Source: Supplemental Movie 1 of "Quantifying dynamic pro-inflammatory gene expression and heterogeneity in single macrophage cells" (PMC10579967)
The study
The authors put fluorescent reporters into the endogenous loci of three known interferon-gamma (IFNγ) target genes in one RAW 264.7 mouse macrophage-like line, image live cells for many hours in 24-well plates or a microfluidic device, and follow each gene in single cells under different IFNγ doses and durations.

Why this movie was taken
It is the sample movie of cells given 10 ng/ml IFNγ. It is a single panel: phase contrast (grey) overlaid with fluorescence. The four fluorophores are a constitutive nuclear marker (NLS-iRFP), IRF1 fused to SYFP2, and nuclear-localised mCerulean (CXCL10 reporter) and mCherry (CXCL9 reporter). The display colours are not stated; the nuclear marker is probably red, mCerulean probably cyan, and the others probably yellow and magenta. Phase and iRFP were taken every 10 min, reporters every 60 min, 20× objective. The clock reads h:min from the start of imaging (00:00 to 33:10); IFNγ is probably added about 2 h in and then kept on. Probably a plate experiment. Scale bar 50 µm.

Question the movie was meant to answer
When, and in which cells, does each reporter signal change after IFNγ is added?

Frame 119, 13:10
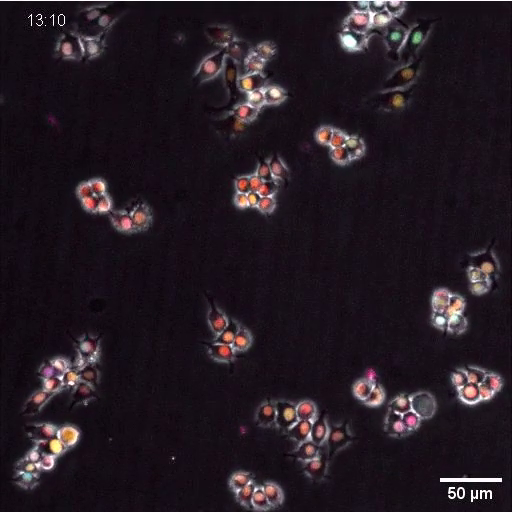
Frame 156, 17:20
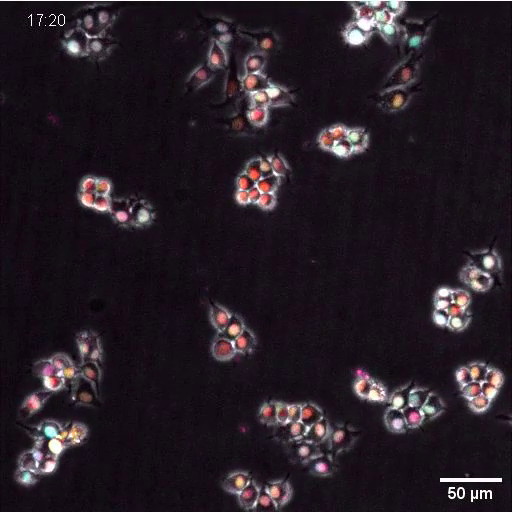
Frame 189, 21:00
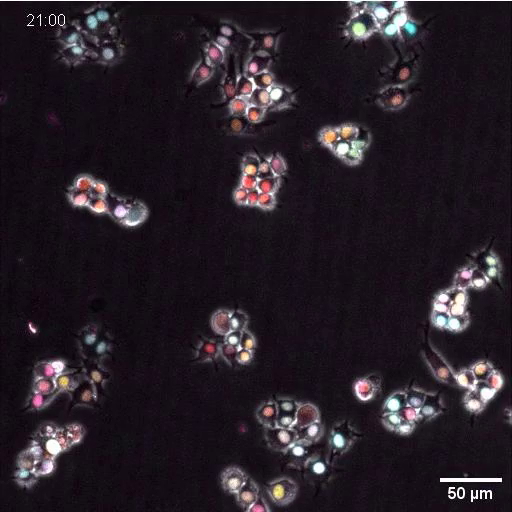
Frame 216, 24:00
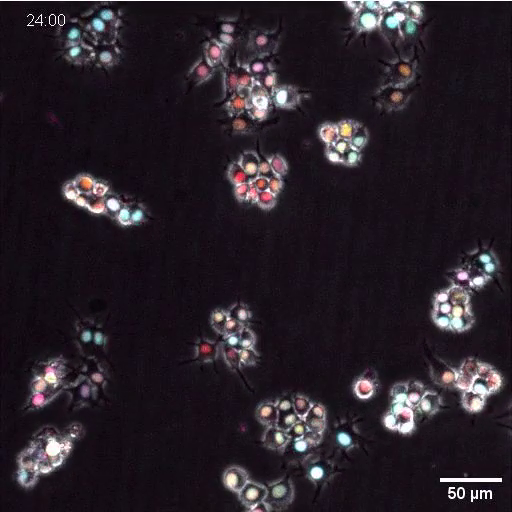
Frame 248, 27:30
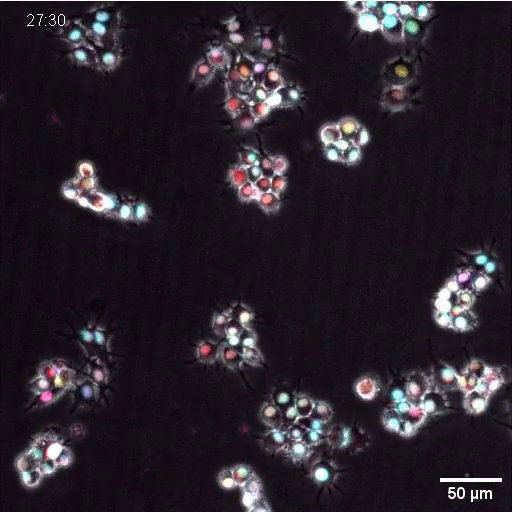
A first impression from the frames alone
IRF1-SYFP2 may stay on chromosomes in mitosis while the NLS reporters disperse. Seen: at 18:00 the swollen round cell at the right edge has an otherwise empty interior crossed by a thin band tinted like IRF1. Less distinct IRF1-tinted centres appear in large round cells at 21:00 and 24:00. Two newborn-looking right-edge cells are also IRF1-tinted at 14:10, when most interphase nuclei have lost much of their IRF1. 18:00, 21:00 and 24:00 are reporter time points, so held-over reporter images cannot explain the band. Known: NLS proteins spread through the cell after envelope breakdown, whereas some DNA-binding factors stay on mitotic chromosomes. Inference: IRF1 may be retained on condensed chromatin, which could carry IFNγ memory to daughters and help explain matched sisters. The notes describe only dispersed signal in these cells. Confidence is low because the signals are overlaid at 20×.

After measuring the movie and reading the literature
IRF1 may stay on chromosomes during division
In 6 of 23 dividing-looking macrophages a yellow signal that is probably the tagged gene regulator IRF1 stayed in a bar or spot where the chromosomes should lie, which is common for DNA-binding proteins and does not show that cells pass on a memory.

When a cell divides, its nuclear envelope breaks down, and proteins held in the nucleus only by a localisation signal should spread. The first reader noticed a thin IRF1-tinted band that did not.

The tests that would settle this cannot be run: there is no separate SYFP2 channel, DNA dye or SYFP2-NLS control. A strict automatic test, asking whether the yellow peak lies midway between the daughters and across their axis, passes cleanly in only one of the eight strongest cells, at 18:00. mCerulean, an NLS reporter, forms its own band at 27:00, and blue rises along with yellow at 12:00 and 18:00. The claimed dividing cell in the lowest group at 21:00 keeps a compact nucleus.

What remains is nevertheless real. The 18:00 frame is a fresh reporter image. A round nucleus becomes a yellow bar, and twenty minutes later the frozen bar lies on the boundary between daughters filled with diffuse iRFP. Green minus blue, which cancels grey, red and cyan, rises in nuclei from 03:00 to 07:00 as IRF1 does. Of 23 dividing-looking cells chosen by eye from all hourly frames, eight have a strong yellow peak, against a maximum of 7.5 before IRF1 appears. By eye, six of the eight have it between the future daughters. The mitotic peak follows the yellow level an hour earlier (Spearman 0.62). In three of the six, blue falls at the spot, so the other reporters are not equally concentrated there; in three it rises.

Seen: a yellow bar or spot in 6 of 23 cells. Inferred: that yellow is IRF1 and that the bar is chromosomes. Untested: cause, site-specific bookmarking and memory. IFNγ is present throughout, and the paper's siblings correlate weakly.

The paper does not report it in the passages read or in its six main figures; supplementary images could not be viewed. The kind of behaviour is well known. A live screen of 501 factors found 111 enriched on mitotic chromosomes, with the tryptophan-cluster family, which includes IRFs, over-represented. An SV40 NLS alone can do the same. That screen's table may already contain IRF1.

I put IRF1 enrichment on mitotic chromosomes at about 65%: at most a modest new case of a known kind.

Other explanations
1. NLS/charge enrichment not specific to IRF1. For: the 27:00 cyan band; blue also raised at 12:00 and 18:00; an SV40 NLS alone enriches HaloTag on live mitotic chromosomes (PMC5156526). Against it as the sole cause: yellow excess in 6 of 23, blue falling in 3 of those 6. Contributes in about 45%; sole cause about 20%.
2. Held-over image of the interphase nucleus. Excluded at 18:00 (fresh frame; round nucleus becomes a bar). <3%.
3. Colour fringing, chroma subsampling or phase artefact. Pre-IRF1 null max 7.5 and the 18:00 bar argue against; could explain small spots such as 13:00 (225,38). About 10%.
4. mCherry exclusion rather than SYFP2 enrichment. Cannot alone make G-B clearly positive. About 5%.
5. Autofluorescence or cell thickness. Absent in pre-IRF1 round cells; thickness could add to all reporters at 18:00 and 27:00. About 7%.
6. Some scored cells in prophase, telophase or dying. Likely for weak ones, including 05:00.

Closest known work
Nearest opened: PMC6353955 (in part): mitotic chromosome binding of 501 mouse transcription factors as C-terminal YPet fusions in live cells; 111 enriched; the tryptophan-cluster family (which includes IRFs, established knowledge) more often enriched; binding largely non-specific. Differs: transgenes, ES cells. IRF1's own value, if measured, is in a table I could not open, so this may already be known.
PMC5156526 (in part): most tested factors, and SV40-NLS-HaloTag, enriched on live mitotic chromosomes; IRF1 not seen in the passages returned.
PMC10350821 (in part): heritable IFNγ memory, faster IRF1 recruitment on re-exposure; no imaging of IRF1 on mitotic chromosomes in the passages returned.
Abstract openings only: PMC12263432, PMC7657446, PMC6168604.
Searches for IRF or IRF1 in mitosis gave no direct report.
Left as new: only that IRF1, tagged at its own gene, behaves this way in IFNγ-treated macrophage-like cells.

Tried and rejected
Automatic daughter-axis geometry: 1 clean pass in 8 strong cells; also near-pass angles in weaker cells (08:00 86 degrees at 0.68; 12:00 second cell 74 at 0.59; 28:00 75 at 0.36), but the finder confuses neighbours, so not used as support beyond 18:00. Minimum projection over each hour: contaminated by the furrow's bright rim. Principal directions of hourly colour change: dominated by moving phase. Interphase-to-mitosis intensity budgets: interphase nuclei saturate. Higher yellow an hour after division: not interpreted, saturation and magenta distort it. Time labels in a check are off (true columns -20, 0, 0, +20, +40, +60, +60 min); corrected in a check. The 33:00 candidate was dropped as possibly dying. Needed but impossible here: separate SYFP2 channel, DNA dye, SYFP2-NLS control, blinded scoring.

